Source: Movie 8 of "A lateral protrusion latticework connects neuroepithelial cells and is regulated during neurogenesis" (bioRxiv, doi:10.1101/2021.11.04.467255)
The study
The authors use live imaging and electron microscopy to examine membrane protrusions at the apical ends (endfeet) of neuroepithelial cells in the embryonic chick spinal cord, and to describe their shape, behaviour and cytoskeleton.

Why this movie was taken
It is part of the basic description of protrusions that extend sideways below the adherens junctions, in untreated tissue. The neural tube was electroporated at stage HH10-12 with the membrane marker pm-eGFP (shown in greyscale; bright = labelled plasma membrane). Labelling is mosaic, so unlabelled cells are present but not visible in the dark areas. At HH17-18 the neural tube was opened and an explant filmed en face, looking at the apical surface. Single panel; each frame is a maximum intensity projection of deconvolved optical sections (by default 10, spaced 0.5 µm). Images every 5 s; the printed clock runs from 00:00 to 10:00, read as min:s. No scale bar is shown.

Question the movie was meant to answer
How do the lateral protrusions of labelled endfeet behave over time, and how are they arranged relative to other cells?

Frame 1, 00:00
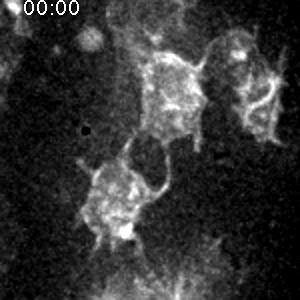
The neuroepithelial cells of the chick spinal cord are dividing progenitors that span the neural tube wall, each ending in a small apical endfoot at the lumen. Adherens junctions, backed by actin, join neighbouring endfeet into a continuous sheet. Below that belt, the endfeet send out lateral protrusions, and the movie asks how long these last, how they move and which cells they reach. Because pm-eGFP marks membrane in only some cells, a protrusion stands out where it passes unlabelled neighbours, which pack the dark areas.

At the start the protrusions are already well developed. Two labelled endfeet lie close together, and the lower one bears several short, finger-like extensions, including one that points away from its partner. Two thin processes span the space between the pair. One is short and fairly straight, while the other bows outward, so together they enclose a dark patch about the size of a small endfoot. This is probably an unlabelled cell, with the processes following its border. A similar arched process runs from the upper endfoot toward labelled membrane beside it. The projection flattens depth, so it cannot yet show which endfoot made each bridge, or whether the membranes truly touch.

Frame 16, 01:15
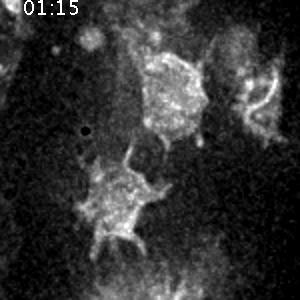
The two endfeet lose one of their links within half a minute, while their bodies stay in place, as expected if the junctional belt anchors them and only the membrane below it remodels. The bowed process is continuous at first, then parts close to the upper endfoot by about 00:25. Its longer piece draws back toward the lower endfoot and by 00:40 is a short hook, while a stub remains on the upper one. The lower endfoot therefore probably made most of this bridge, either meeting the stub tip to tip or being severed near it; thinning below detection or leaving the imaged depth could mimic a break. Retraction probably reflects actin disassembly or rearward flow.

The straighter process persists as a shaft rooted in the lower endfoot, but from about 00:15 its tip mostly stops short of the upper endfoot, so neither side is firmly bridged for most of this minute. Elsewhere on this endfoot, the finger pointing away from its partner fades as an upright spike appears nearby by 00:40, then weakens. Turnover thus takes tens of seconds.

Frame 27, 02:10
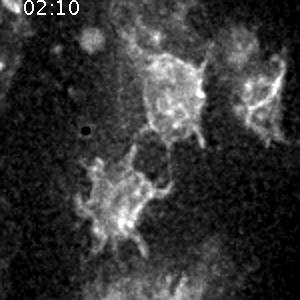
The two endfeet restore their lost link, following nearly the same curved border as before. At 01:15 the upper endfoot's stub already trails a faint thread toward the hook on the lower one. The thread becomes traceable across the gap by about 01:40, clearer by 01:50, and is still there, thin and faint, at 02:10. Both endfeet contribute a thicker base, which fits protrusions meeting partway, although a very fine tether may have survived all along. That strengthens the earlier caution that the break could have been thinning below detection.

On the other side of the dark patch, the straighter process stays rooted in the lower endfoot while a faint arch from the upper endfoot's corner reaches toward its tip around 01:35, weakens, then returns by 02:10. The patch is again nearly encircled, supporting an unlabelled endfoot whose border probably guides both protrusions. Contact therefore seems intermittent and repeatable, while the endfoot bodies hold their positions.

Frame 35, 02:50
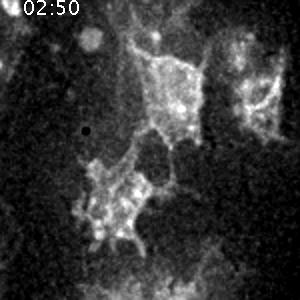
The two endfeet now close the ring around the dark patch, making it more likely that this is an unlabelled endfoot wrapped by protrusions from both labelled cells. The arch from the upper endfoot and the straighter process from the lower one join into a continuous line by 02:15 and stay joined through 02:50, so this connection outlasts the earlier brief approaches. Its lower part then broadens into a faint web running into the endfoot body. This suggests a thin sheet spreading beside the process, perhaps driven by branched actin, although tilting or overlapping membrane could look similar. The opposite link stays thin and patchy, but is traceable to its base at 02:50.

Protrusions elsewhere follow their own timing. The upper endfoot's spike beside the patch shortens to a blunt nub, while its corner farthest from the partner draws out a new curved process from about 02:15, reaching the other way. A faint side branch emerges beyond the lower endfoot's hook from about 02:30, pointing into unlabelled territory. Membrane continuity in a projection shows close apposition at most, not fusion.

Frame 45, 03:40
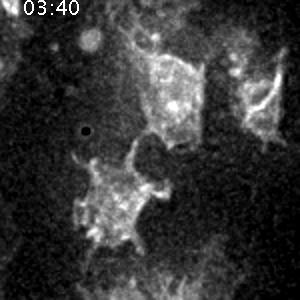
Both endfeet let go of the ring and then rebuild one side of it, so even the longer-lived contact is temporary. The bowed link parts midway by 03:05, leaving a stub on each endfoot. By 03:15 the straighter link has opened too: the upper endfoot's arch withdraws almost to its corner and the lower process shrinks to a short spike, losing its web. That connection therefore lasted just under a minute. The lower spike then thins and lengthens as a faint arch regrows from the upper endfoot by 03:30, and they meet again by 03:40, supporting contact made from both sides. Actin regrowth at retained bases, guided by the border of the presumed unlabelled endfoot, probably explains the repeated route.

The bowed link stays open, its lower remnant thickening into a stubby hook, so any shared trigger for the two losses did not synchronise their recovery. Meanwhile, the lower endfoot's outer corner extends a fine filament away from its partner, the side branch beyond the hook disappears, and a process along its outer flank curls into a small ring by 03:05. The upper endfoot also loses the last of its process toward the labelled neighbour by about 03:40, leaving a squared corner.

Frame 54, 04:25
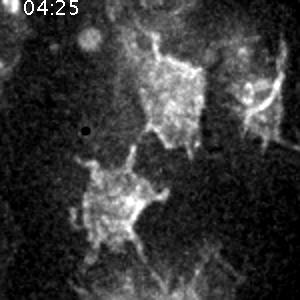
The lower endfoot now reaches across a longer span of unlabelled tissue, so its protrusions are not confined to the ring. The process at its far end, a short spike at 03:40, lengthens late in the interval. By 04:25 it continues as a thin line to labelled membrane beyond, from which a streak already points toward it by about 04:10, so both sides probably contribute. The neighbouring labelled endfoot beside the pair sends out two processes: a fine filament from its lower corner, visible by 03:45 and at the field edge by about 04:05, and an upper spike that starts lengthening at about 04:10. The upper endfoot raises a new spike from its far edge by 04:25. This is outgrowth within tens of seconds, probably by actin polymerisation.

In the ring, the straighter link weakens by 03:50. The lower process briefly broadens around 03:55, then becomes a narrow rod by 04:10, leaving only a faint thread to the upper endfoot's corner. A small sheet may have collapsed into a finger, though tilting could mimic this. The bowed link stays open: the hook persists, while the upper endfoot grows a short spike from its opposite corner without reaching it. Regrowth therefore does not guarantee reconnection.

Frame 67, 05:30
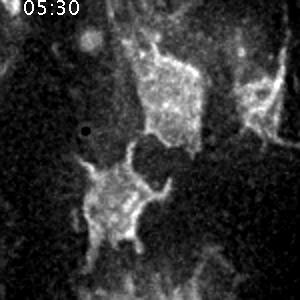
The labelled neighbour makes the longest reach so far while the lower endfoot drops its own, so individual protrusions run on separate timetables. The neighbour's upper spike extends as a thin process that reaches the field edge by about 05:00, gaining well over half an endfoot width in under a minute, and it is still there at 05:30; its lower filament also lasts. The lower endfoot's line to labelled membrane beyond its far end is gone by 04:35, leaving a short spike that persists without re-extending. At the neighbouring corner, a blunt process lengthens into a tapered finger by 05:20, and the outward filament straightens and thickens.

In the ring, the straighter process strengthens its faint thread into a continuous link with the upper endfoot's corner by 05:00, then loses it by 05:30, mostly by withdrawal or thinning at the upper end; its own shaft remains, tip bent. Meanwhile the hook broadens around 05:10 and turns up into a slender finger by 05:30, along the old bowed route but well short of the upper endfoot. This favours renewed actin-driven growth from a retained base, probably steered by the unlabelled cell's border.

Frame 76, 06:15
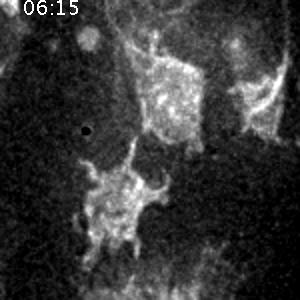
The lower endfoot remakes its straighter contact almost at once, then lets it go again, while its hook changes from a single finger into a fork. The straighter process meets the upper endfoot's corner by 05:40 and remains joined through 06:00, then a gap reopens beside that corner by 06:10. Its shaft stays long, so only the last stretch withdraws or thins, and a retained shaft could explain such quick reconnection.

The hook first spreads into a small web on its outer side by 05:50. By 06:10 this has resolved into two tips: a slender finger, which curls back along the dark patch by 06:15, and a blunt knob facing away. A sheet that splits into fingers suggests branched actin being reorganised into bundles, though neither network is labelled here. The bowed link stays open.

Elsewhere, the outward finger kinks and the neighbouring corner's finger narrows. The separate labelled neighbour's lower filament is largely lost by 06:15 after about two minutes, while the thin process from its opposite end still reaches the field edge. Even one cell therefore runs short-lived and persistent protrusions side by side.

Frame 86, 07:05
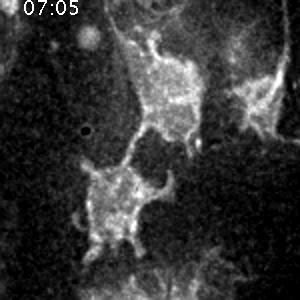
The two endfeet re-establish their straighter contact within about 5 s and then hold it, so this pairing can be robust as well as fleeting. The gap is closed by 06:20, and the link remains continuous through 07:05. The upper endfoot's corner tapers into it and the upper stretch thickens, suggesting that this cell now supplies more of the bridge, or that the two protrusions overlap side by side. The bridge bows around the dark patch by 06:55, then straightens, consistent with tracking the presumed unlabelled endfoot's border.

Across the patch, the fork merges into a small web topped by one upright finger. The upper endfoot's facing corner briefly extends a thin spike around 06:40 and later shows two short prongs, but the bowed link stays open. The lower endfoot's outward finger shortens to a blunt stub, while the separate neighbour's lower corner regrows a filament to the field edge.

A line also appears across the upper endfoot from 06:40, possibly a membrane fold or overlapping membrane.

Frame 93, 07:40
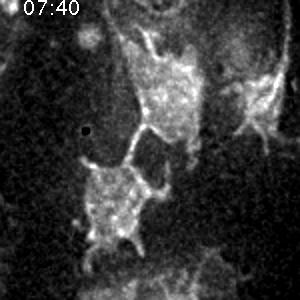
The two endfeet keep their straighter contact throughout, making this the longest-lasting link so far: about 80 s since it closed at 06:20. The bridge kinks between 07:15 and 07:30 without breaking, then straightens by 07:40. It is therefore flexible; shifting tension or pressure from the presumed unlabelled endfoot could cause this, though neither is measured.

Across the patch, both cells extend toward the open gap. The lower endfoot's web narrows into a slim stalk, with a thinner upright finger lengthening by 07:30. The upper endfoot's two prongs lengthen into a narrow loop by about 07:15, then become a ragged, sheet-like extension by 07:40. The tips now reach similar levels but lie side by side, so nearness alone does not ensure contact.

The separate neighbour grows two short fingers from its lower edge late in the interval as its filament to the field edge fades, again replacing one reach with others. The line across the upper endfoot has gone, favouring a transient fold or overlap over a stable boundary.

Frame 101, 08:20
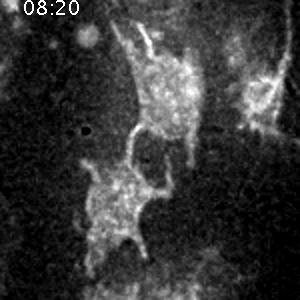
The two endfeet keep their straighter contact for the whole interval, now two minutes since it closed at 06:20, showing that the same pairing can be brief or sustained. The bridge is almost straight until about 08:05, then bows outward around the dark patch by 08:15. Slack in the bridge or pressure from the presumed unlabelled endfoot could cause this; both remain guesses.

Across the patch, the upper endfoot's ragged extension narrows within about 15 s into a slender finger that lasts through 08:20. This again fits a sheet reorganised into an actin bundle, though tilting could look similar. The lower endfoot's upright finger persists beside it with little net growth, its base changing from a curve to a sharper corner. The tips still do not join, so persistence does not guarantee contact either.

On the side away from its partner, the upper endfoot's spike, present since about 04:25, is now a long, bright rod. At its far end, the lower endfoot turns a curved finger into a broader, web-like extension. The separate neighbour's two short fingers retract into a blunt edge by 08:20, as a faint filament reappears toward the field edge.

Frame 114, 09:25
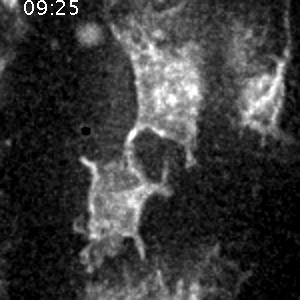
The two endfeet keep their straighter contact for a third minute, so it now far outlasts every earlier one here, and the partners probably stabilise it, perhaps by adhesion, though nothing here labels that. The bridge kinks around 08:50 without parting, and by 09:25 it is thick beside the upper endfoot and thinner below. It continues into a sharpened membrane edge along the upper endfoot, outlining more of the presumed unlabelled endfoot.

Across the patch, contact still fails. The upper endfoot's finger shortens slightly and its tip flares into a small foot by 09:05. The lower endfoot's upright finger thins and shortens, while a blunt knob regrows outward from its base by 09:15, recreating the earlier fork. This suggests that the corner is a persistent site of actin-driven growth.

At its far end, the lower endfoot's web rounds up by 08:50, then spreads into a ruffled sheet, whereas the upper endfoot's upper spike shrinks into a mesh-like edge. Sheets and fingers thus continue to interchange around stable bodies.

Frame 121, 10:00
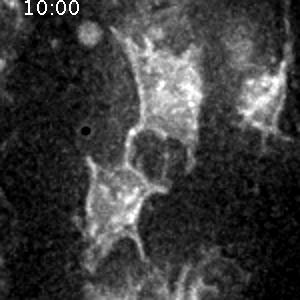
The two endfeet end the movie with the straighter contact still in place, more than three and a half minutes after it closed, despite weak signal midway around 09:35-09:40. The lower endfoot fills in beside its half of the bridge, so by 09:50 that half looks like the cell's edge and a shorter, thick bridge meets its corner. A spreading sheet could do this, as could a change in tilt.

The lower endfoot's upright finger regrows from 09:45 and by 10:00 forms a faint, beaded line almost to the upper endfoot's edge, bypassing that cell's thinning finger. It nearly subdivides the dark patch, which could therefore hold more than one unlabelled profile, although the finger may simply cross above or below a single cell.

At its far end, the lower endfoot's spike again lines up with a streak rising from labelled membrane beyond; the two nearly or just meet at about 09:35-09:40, along much the same path as at 04:25. Its ruffled sheet narrows into a tapered arm, while the upper endfoot's mesh-like edge resolves into short spikes. The neighbour's thin process still reaches the field edge, about five minutes after it got there. Protrusions thus remodel over seconds to minutes around fairly stable bodies; any signalling role is untested here.

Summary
Chick spinal cord neuroepithelial cells keep their apical endfeet in place, presumably through the junctional belt, while the membrane below extends, retracts and rebuilds protrusions over seconds to minutes. At 00:00 two labelled endfeet nearly encircle a dark patch, probably an unlabelled endfoot, with a bowed and a straighter process. The bowed link parts by 00:25, is faintly restored by about 01:40 and opens again by 03:05. It then stays open until a faint, beaded line nearly crosses the gap at 10:00. The straighter link joins from 02:15, opens by 03:15, then remakes and loses contact several times. After closing by 06:20 it lasts to the end, with weak signal around 09:35. Both cells appear to contribute to these contacts. A separate labelled neighbour grows a long thin process from about 04:10 that reaches the field edge by about 05:00 and is still there at 10:00. The lower endfoot's own long reach at 04:25 is gone by 04:35 and is nearly or just remade at about 09:35-09:40. Elsewhere, fingers, forks and web-like sheets interchange. Actin probably drives this remodelling, but only membrane is labelled.

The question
The movie answers the behaviour part clearly: lateral protrusions are dynamic, vary in length and shape, and last from about ten seconds to at least five minutes. Compare the closed ring at 02:50, the open one at 05:30 and the sustained single link at 07:40 and 10:00. In mouse spinal cord, progenitor protrusions also extend beyond immediate neighbours, with a median lifetime of 4 min (PMC11789279). The movie answers the arrangement part only partly. The two labelled bodies stay separated by dark tissue roughly half an endfoot wide, so their protrusions let endfeet that are probably not direct neighbours meet around unlabelled ones, and sometimes approach labelled cells beyond (00:00, 02:50, 04:25). Unlabelled borders are inferred, so wrapping of one particular cell is not proven. The projections cannot establish depth below the junctions, true contact or fusion, and only a few endfeet are seen.

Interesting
1. Protrusions regrow from the same endfoot corners, such as the lower endfoot's hook (00:00, 05:30, 10:00). These corners may be vertices where several cells meet, with local actin regulators and borders guiding growth. Recurrence is clear here; the cause is a guess. Test: label junctions and actin together, then ablate or optogenetically inhibit one corner.

2. One contact changes from repeated brief meetings to more than three minutes, while the other mostly fails. Adhesion may stabilise selected contacts. I am fairly sure of the difference in duration, but not of adhesion. Test: label the two cells in different colours, image adhesion proteins, and measure lifetimes after blocking them.

3. Sheets seem to become fingers, as when the web at 05:50 resolves into two tips by 06:10. Branched actin may be reorganised into bundles; I am moderately sure of the shape change, since tilt could mimic it. Test: fast volumetric imaging of actin with Arp2/3 or formin inhibition.

